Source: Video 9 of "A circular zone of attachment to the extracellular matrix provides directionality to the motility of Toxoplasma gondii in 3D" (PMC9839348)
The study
The authors study how the tachyzoite stage of the parasite Toxoplasma gondii, a single cell without cilia or flagella, moves through a three-dimensional extracellular matrix. They combine live imaging of parasites embedded in Matrigel or fibrin gels with mapping of the forces exerted on the matrix.

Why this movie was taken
It is part of the basic description of how individual parasites look while moving in 3D. It shows one parasite, apparently wild type (the caption does not state the genotype), in a gel; the caption does not say whether Matrigel or fibrin. Imaging is brightfield with no fluorescent marker, so bright and dark edges are optical contrast, not labels. There is one small square panel in the centre of a black frame. The methods for brightfield give a 60x objective and stacks of 21 planes 1 µm apart, 360 stacks in 302 s (about 0.84 s per stack). The printed clock (h:min:s) runs from 0:01:48.381 to 0:02:05.185, about 17 s. Scale bar 5 µm.

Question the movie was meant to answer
How do the position, orientation and body outline of the parasite change over time in the matrix?

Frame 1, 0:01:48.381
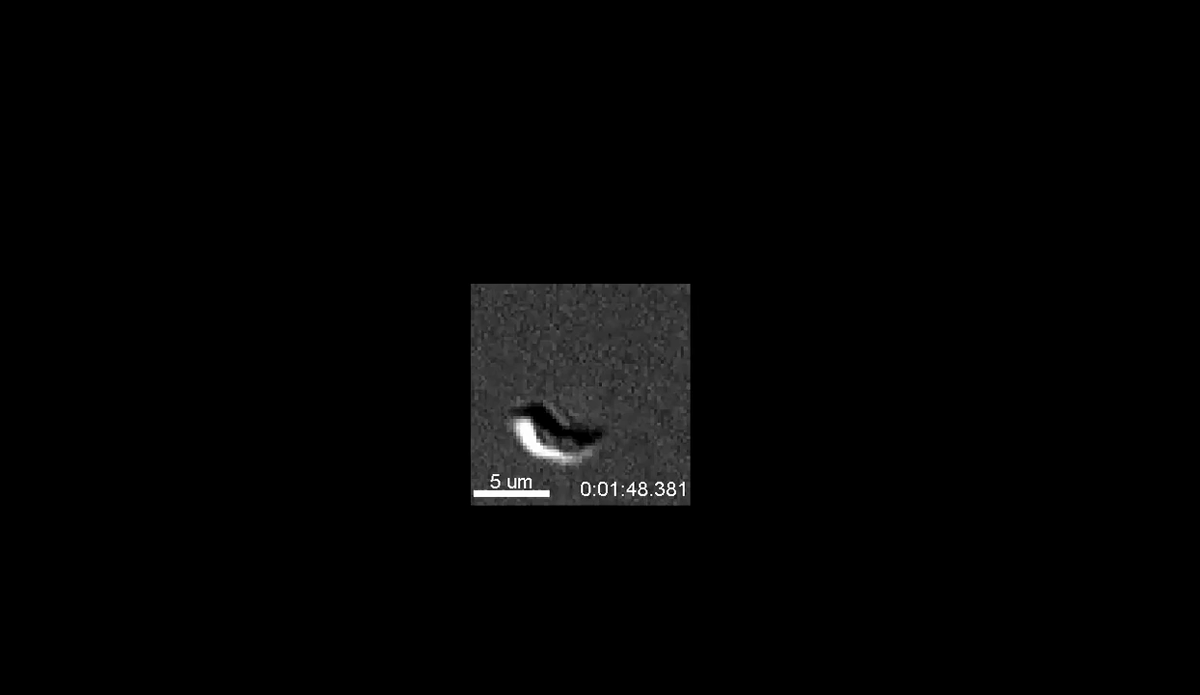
A *Toxoplasma* tachyzoite is a single, polarized cell that moves without cilia, flagella or crawling protrusions. In this parasite, earlier work places the motor, myosin A, between the plasma membrane and the inner membrane complex. The motor drives short actin filaments rearward, and these are coupled to adhesins such as MIC2, secreted from micronemes at the apical end. When the adhesins grip the matrix, rearward pull becomes forward motion. A basket of spiralling subpellicular microtubules beneath the membrane helps hold the crescent shape, and in 3D gels tachyzoites typically follow corkscrew-like paths. The experiment asks how this chiral, fairly stiff cell travels, turns and perhaps deforms when matrix surrounds it on all sides.

Here the parasite lies as a curved body about 6–7 µm long, close to the usual tachyzoite length, with one convex and one concave flank. The strong bright and dark edges are optical contrast, so they outline the cell without reporting any molecule. The gel around it shows no resolvable fibres, so its grip on the matrix cannot be seen. One frame cannot show whether it is gliding or paused, nor which end is apical; the direction of later travel should suggest that, since tachyzoites normally lead with the apical end.

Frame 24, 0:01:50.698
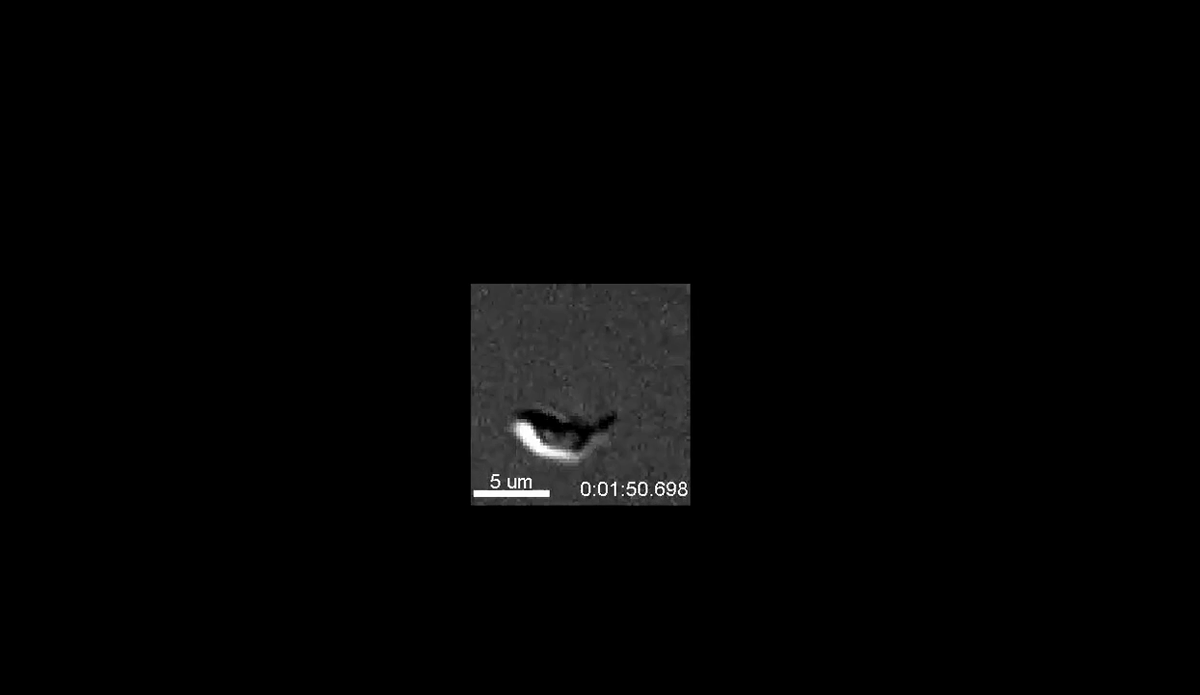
The parasite is starting to advance, led by the end that is probably apical. That tip has moved about 1.5 µm, bending toward the concave side, while the opposite end has shifted much less, well under 1 µm. The leading part now projects as a narrow, angled extension, and a kink has formed in the convex flank where it meets the wider body behind.

The likely drive is myosin A pulling actin and its attached adhesins rearward near the front, with the bulk of the cell yet to follow. The narrowing could mean that the body is squeezing through a tight matrix opening, or that adhesion and force are concentrated there. The front may also be flexing on its own, as the apical conoid region can. Because a curved cell rolling on its long axis, or tilting relative to the focal plane, could also change this outline, a true constriction is not yet established. It would be supported if the narrowing stayed fixed in the gel as the body passed through.

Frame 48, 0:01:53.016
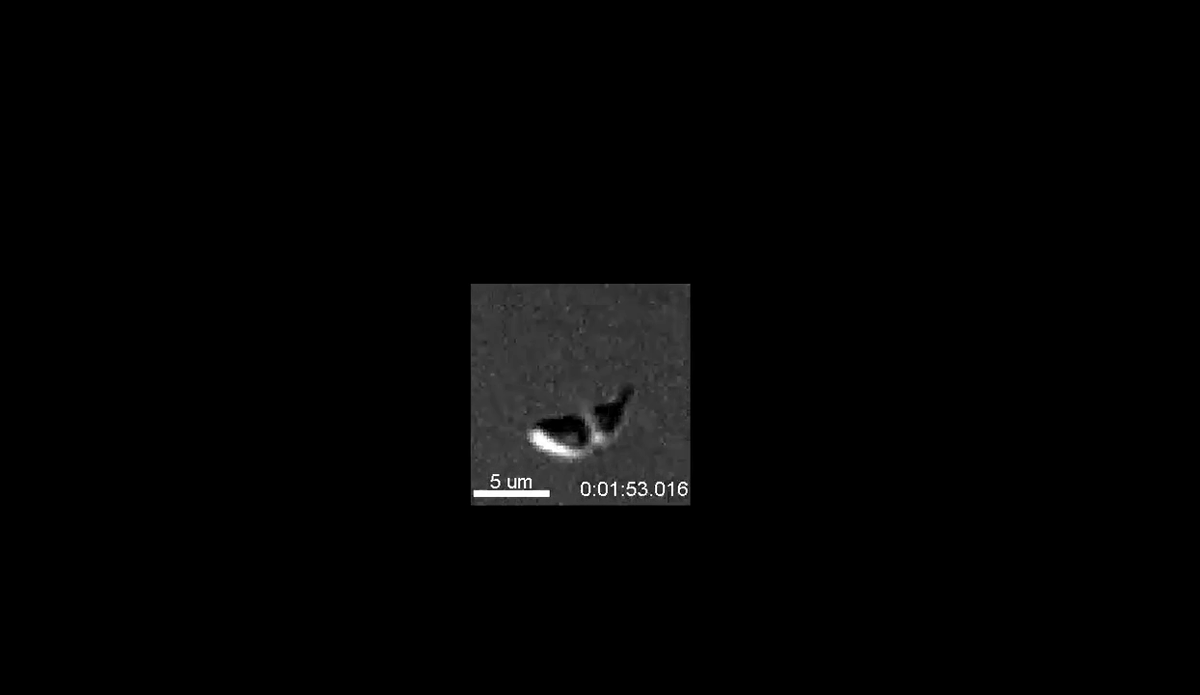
The parasite now seems to be threading itself through a narrow zone that stays put in the gel. The waist between front and rear has moved only a few tenths of a micrometre, while the front beyond it has grown from about 2 to nearly 4 µm long and widened behind its tapered tip, and the rear has shortened. The tip advanced about 2 µm and the back about 1.2 µm in 2.3 s. This meets the test set earlier and favours a true constriction over rolling or tilt, which need not hold the waist in place. The sharp line across the waist is optical contrast, not division.

A fixed waist could be a tight pore in the matrix, or a ring of adhesins gripping it, like the moving junction of host-cell invasion, through which myosin A hauls the body. Brightfield cannot separate these. The parasite's flexible pellicle probably allows the squeeze. The outline is identical at 51.857 and 52.437 s because the clock ticks faster (0.58 s) than new stacks arrive (0.84 s), so this is a repeated image and not a pause.

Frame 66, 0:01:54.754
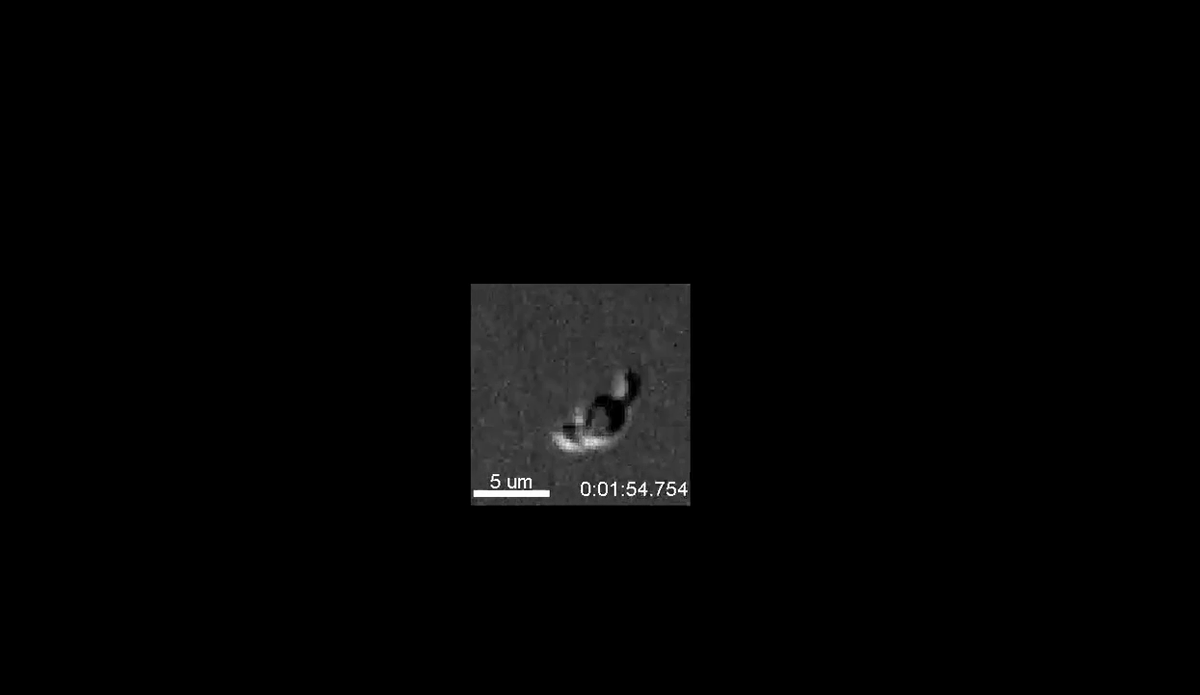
The parasite has now drawn most of its body through the constriction, leaving only a short rear lobe behind it. That lobe has shrunk from about 4 to 2 µm as the back end advanced roughly 1.5 µm, while the front has lengthened to almost 6 µm and filled out beyond the waist. The tip gained only about 1.2 µm and is turning further toward the concave side, as expected if the cell follows a curved path. The bulk of the cell is moving at its fastest so far: the centre of the outline shifted about 1.5 µm over the two new stacks, close to 0.9 µm/s. Whatever forms the waist is therefore not holding the body back as its widest part goes through.

The waist has slipped slightly rearward, by about half a micrometre, against the direction of travel. Perhaps the parasite is pulling an elastic gel back as myosin A hauls on an attached ring of adhesins; a tilting cell could give the same shift. A second narrowing has sharpened just behind the tip, either a new tight or gripping zone or simply the apical taper bending.

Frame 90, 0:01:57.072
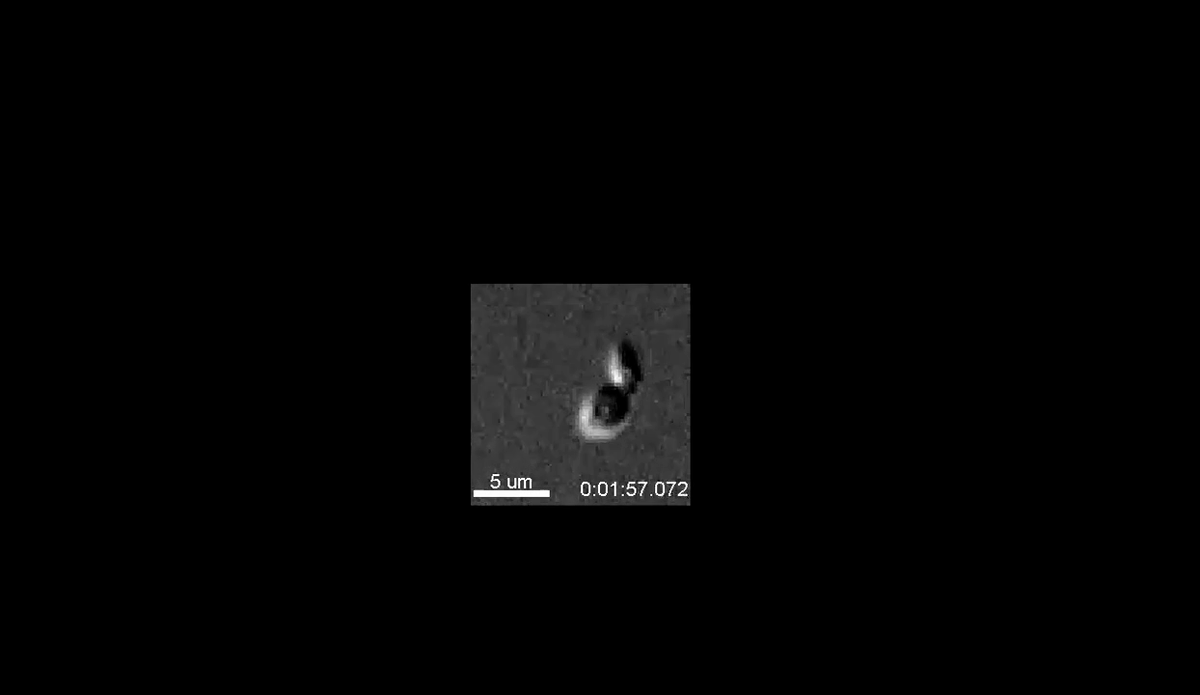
The parasite has pulled its tail clear of the first constriction and is now passing through a second one farther along its path. The small rear lobe merged into the body by 56.493 s, leaving a rounded rear bulb, while the tip and back each advanced about 1.8 µm. The cell therefore kept its roughly 7 µm length, reshaping as it moved.

The second narrowing shifted only about 0.2–0.4 µm through 56.493 s while the front lobe beyond it grew from about 2 to nearly 3 µm. An apical taper would have travelled with the tip, so this favours a new tight or gripping site. In the last step, however, its concave side moved forward almost as far as the tip, so body bending or a yielding gel probably contributes. Myosin A could be hauling the cell past successive adhesion rings, but no molecule is visible here.

The long axis has swung roughly 25° toward the concave side, consistent with a curved path, though one turn does not establish a corkscrew.

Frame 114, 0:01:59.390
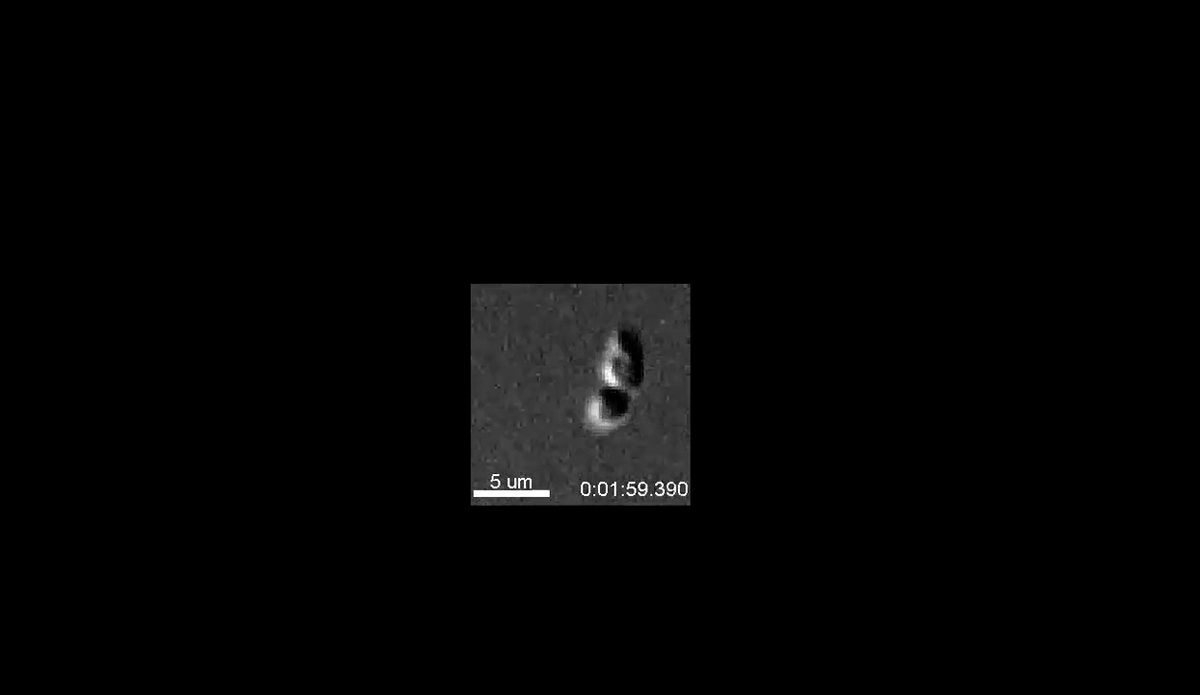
The parasite is feeding its body through the second constriction, now at about half its earlier speed. The front lobe has lengthened from just over 3 to about 4 µm and broadened behind its tip, while the rear bulb has become shorter and narrower, as expected if cell contents pass forward through the waist. The tip gained about 0.8 µm in 2.3 s and the back about 0.7 µm, so the cell kept its length.

The waist's concave edge stayed within about 0.2 µm, slipping rearward if anything. Its convex edge still moved forward with the body in the first step and then settled too. Body bending may thus have helped to shape the waist early on, but afterwards it behaves like a site fixed in the gel. The slowing could reflect resistance as the wide mid-body meets a tight pore or ring, probably with the nucleus in it; during host-cell invasion the nucleus is a known obstacle at the junction [PMC6893294]. Alternatively, myosin A may be pulling less effectively, or some motion may be out of the focal plane. Brightfield shows neither nucleus nor adhesins.

The long axis turned only about 6° and the front has straightened, so the curved path is not continuing steadily in this view.

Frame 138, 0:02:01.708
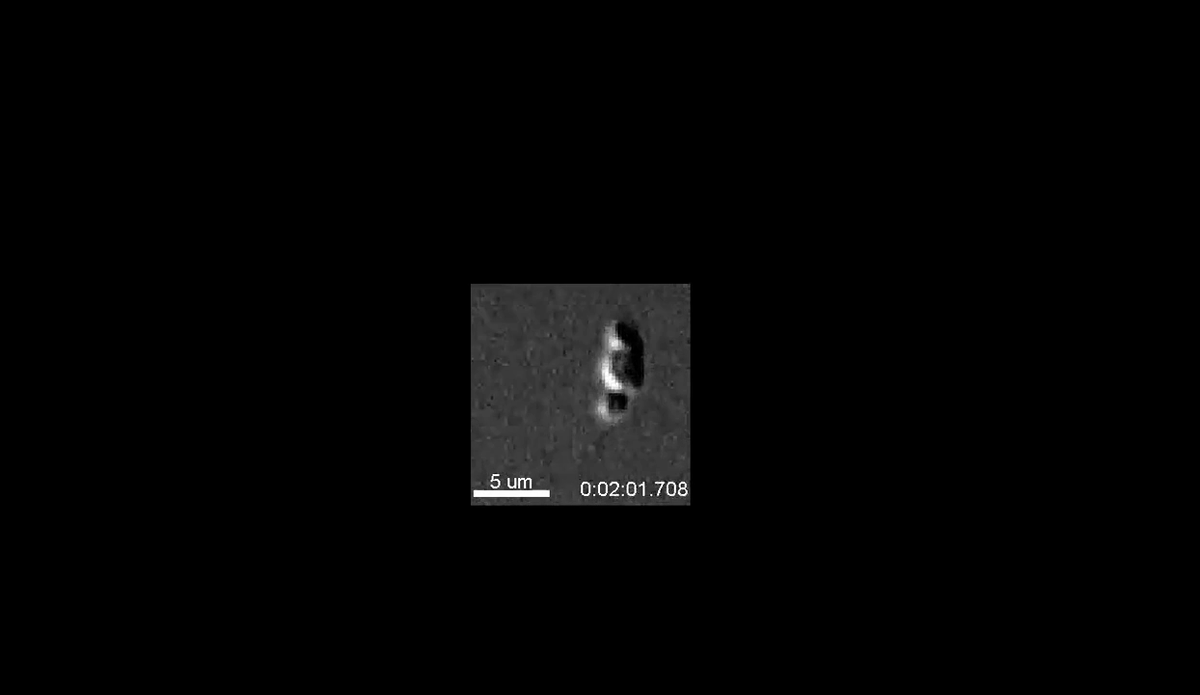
The parasite keeps feeding its body through the second constriction, gaining ground more by drawing in its rear than by extending its front. The rear bulb shrank from about 3.2 to 2.3 µm long and narrowed by nearly a third, while the front lobe grew from about 4 to almost 5 µm. The back advanced nearly 0.8 µm and the tip about 0.5 µm, so the cell shortened slightly. Only two new stacks fall in this interval, so the pace is at least as fast as before, with the outline's centre moving about 0.5 µm/s.

The two sides of the waist behave differently. Its concave edge slipped rearward by about 0.3 µm, but its convex edge held within 0.1 µm. Such one-sided slip suggests that the plane of the waist is rotating as the body swings another 7° or so, and is weaker evidence for myosin A pulling the whole gel back than the shift at the first constriction.

The tip is bending toward the concave side again. A step in contrast inside the front lobe, nearly 2 µm behind the tip, has moved forward about as far as the tip, and the outer outline there is not clearly indented. It therefore travels with the cell, more like the flexing apical end or internal structure than a third gripping site.

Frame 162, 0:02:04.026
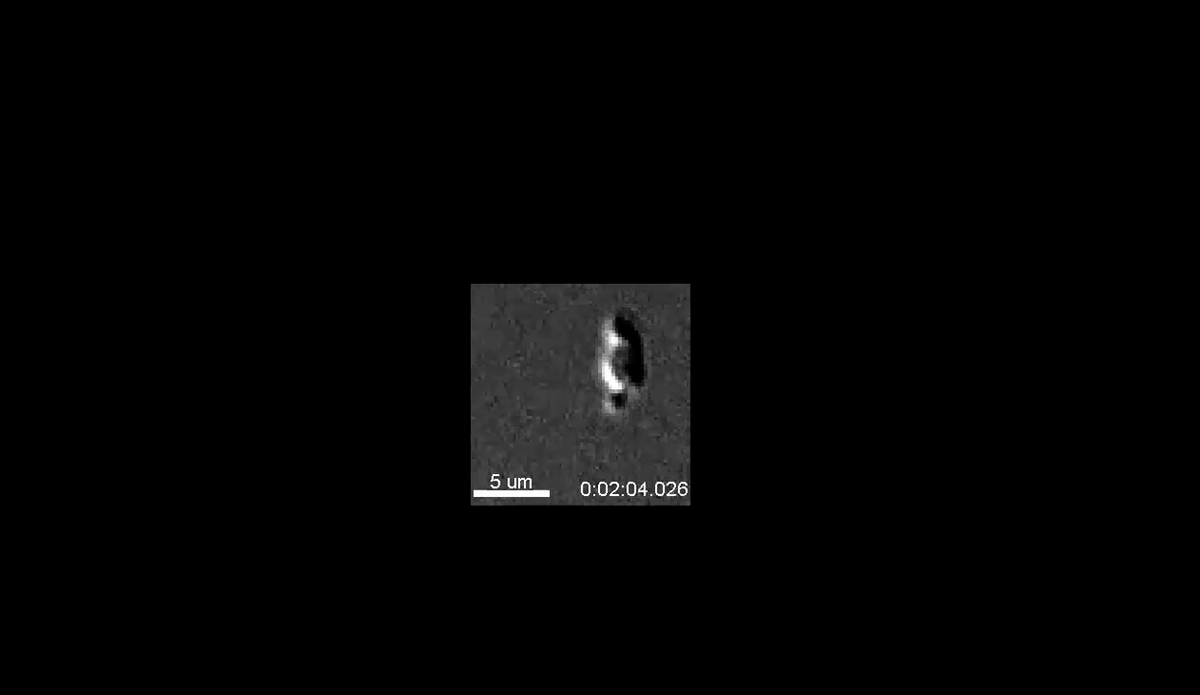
The parasite has drawn nearly all of its body through the second constriction, leaving only a small tail behind, and then it has almost stopped. The rear lobe shrank from about 2.3 to 1.5 µm long and narrowed further as the front lobe grew to just over 5 µm. Tip and back each advanced about 0.4–0.6 µm, but nearly all of this happened by 02.867 s. In the new stack at 04.026 s the outline's centre has shifted by only about 0.04 µm, against roughly 0.2–0.4 µm per stack shortly before.

Stopping with so little left to pass is hard to explain by a wide mid-body jammed in the opening. Traction driven by myosin A may have paused, or the tail may be held at the waist. Pauses between bursts are known for tachyzoites in Matrigel [PMC3906025]. A soft margin has appeared around the tip, so some motion into depth could also be hidden, although the rest of the outline hardly changed.

The waist stayed in place to within the resolution of the image on both flanks. With waist, tip and back all still, the gel offers no sign of being pulled further or of springing back. The convex flank remains smooth, and no third constriction is established.

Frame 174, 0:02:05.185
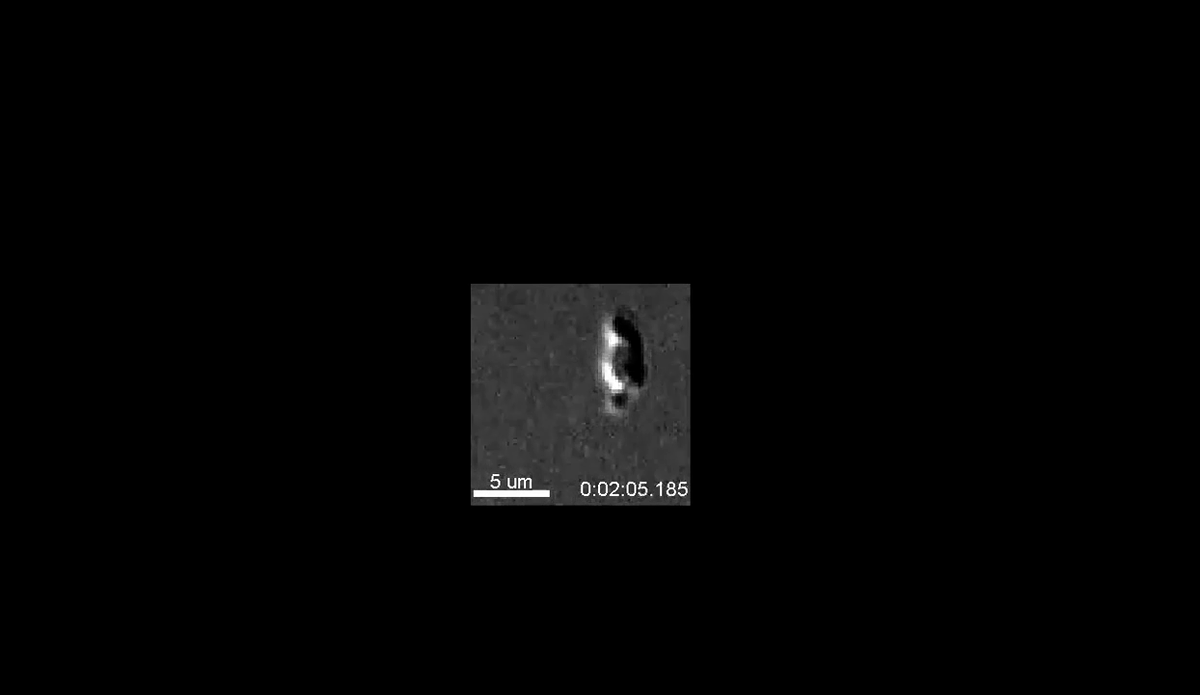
The parasite stays almost stationary through the end of the movie, with a short tail still behind the second constriction. Two new stacks arrived in this last 1.2 s, and in each the outline's centre shifted by no more than about 0.05 µm. Tip, waist and back all held within about 0.1 µm. Together with the previous stack, this makes three in a row without clear progress, so the cell has stopped or paused in this view; it is not simply continuing slowly. The tail's contrast has weakened without the tail shortening, so the tail may be thinning as its contents pass forward, or tilting out of focus. Whether the pause is a lapse in myosin A traction, a tail held at the waist or a turn into depth cannot be told here.

Across 17 s, the parasite advanced roughly 8–9 µm while its body narrowed at two successive sites that stayed nearly fixed in the gel. Body and path bent toward the concave side, but no full corkscrew turn was seen. The fixed waists support local constriction, but whether each is a tight pore, an adhesive ring hauled on by myosin A, or both remains unresolved without labelled adhesins or matrix-displacement data.

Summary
A *Toxoplasma* tachyzoite is known from other work to glide using myosin A. Beneath the plasma membrane, this motor pushes actin and attached adhesins rearward, and their grip on the matrix carries the cell forward. None of these molecules is visible here.

The parasite began as a smooth curved body (1:48.4). By 1:50.7 its leading, probably apical, end was advancing as a narrow extension. By 1:53.0 the body was threading through a waist that stayed nearly fixed in the gel: the front lengthened as the rear shrank, the body moved fastest (about 0.9 µm/s near 1:54), and the tail cleared by 1:56.5. A second waist, visible behind the tip from 1:53.6 and sharp by 1:54.8, held nearly in place after about 1:57.7 as most of the body passed through it. The cell then stopped, apart from barely measurable shifts, from 2:02.9 to the end at 2:05.2, with a short tail still behind. The tip covered almost 9 µm, averaging roughly 0.8 µm/s until 1:57, 0.3 µm/s until 2:02.9 and almost nothing afterwards. The fixed waists favour local constriction, by a tight pore, an adhesive ring or both.

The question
The movie answers this clearly for projected position and outline, but only partly for 3D orientation. The parasite moved with one end leading, never reversing, slowed after 1:57 and paused after 2:02.9. Its long axis swung about 100° toward the concave side, some 80° of it between 1:48.4 and 1:57.1 and about 20° more by 2:05.2. The outline changed from a smooth crescent to two lobes (1:53.0), then to a narrow front and rounded rear bulb (1:57.1), then to a long front with a short tail (2:01.7, 2:05.2). Length began just over 6 µm and then stayed near 7–7.5 µm. Depth, rotation about the long axis and a full corkscrew turn cannot be read from this view.

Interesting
1. The first waist slipped about 0.5 µm rearward while the body moved forward, as if the parasite pulled the gel back through a ring of adhesins. At the second waist only the concave edge slipped, so rotation of the waist with the turning body is as likely. Companion recordings show microspheres displaced toward a moving parasite, and the one MIC2-knockout parasite in the companion movie turned without an obvious fixed waist; both fit grip, but single cells prove little. A MyoA-knockout parasite there still moved, slowly, with a narrowed front, so myosin A is not strictly needed. Confidence is low to moderate; tagged adhesins imaged with beads or labelled fibrin would separate traction from a passive pore.

2. The second waist appeared before the tail left the first, about 3–4 µm farther along, or half a body length. New grip sites might form near the apical end at regular intervals. Confidence is low with two sites, and no third site was established. Measuring spacing in many parasites, gels of different pore size and motor or adhesin mutants would test this.

3. The parasite went fastest midway through the first constriction and stopped with only a tail left in the second, so constriction alone does not set its speed. Tachyzoites in Matrigel are known to move in bursts, slowing and sometimes pausing where the path curves and twists most [PMC3906025]; a turn into depth could therefore accompany the stop, and the softened tip margin permits some tilt. The stop in projection is fairly certain, its cause is not. Tracking the whole cell through the z-stacks would decide.

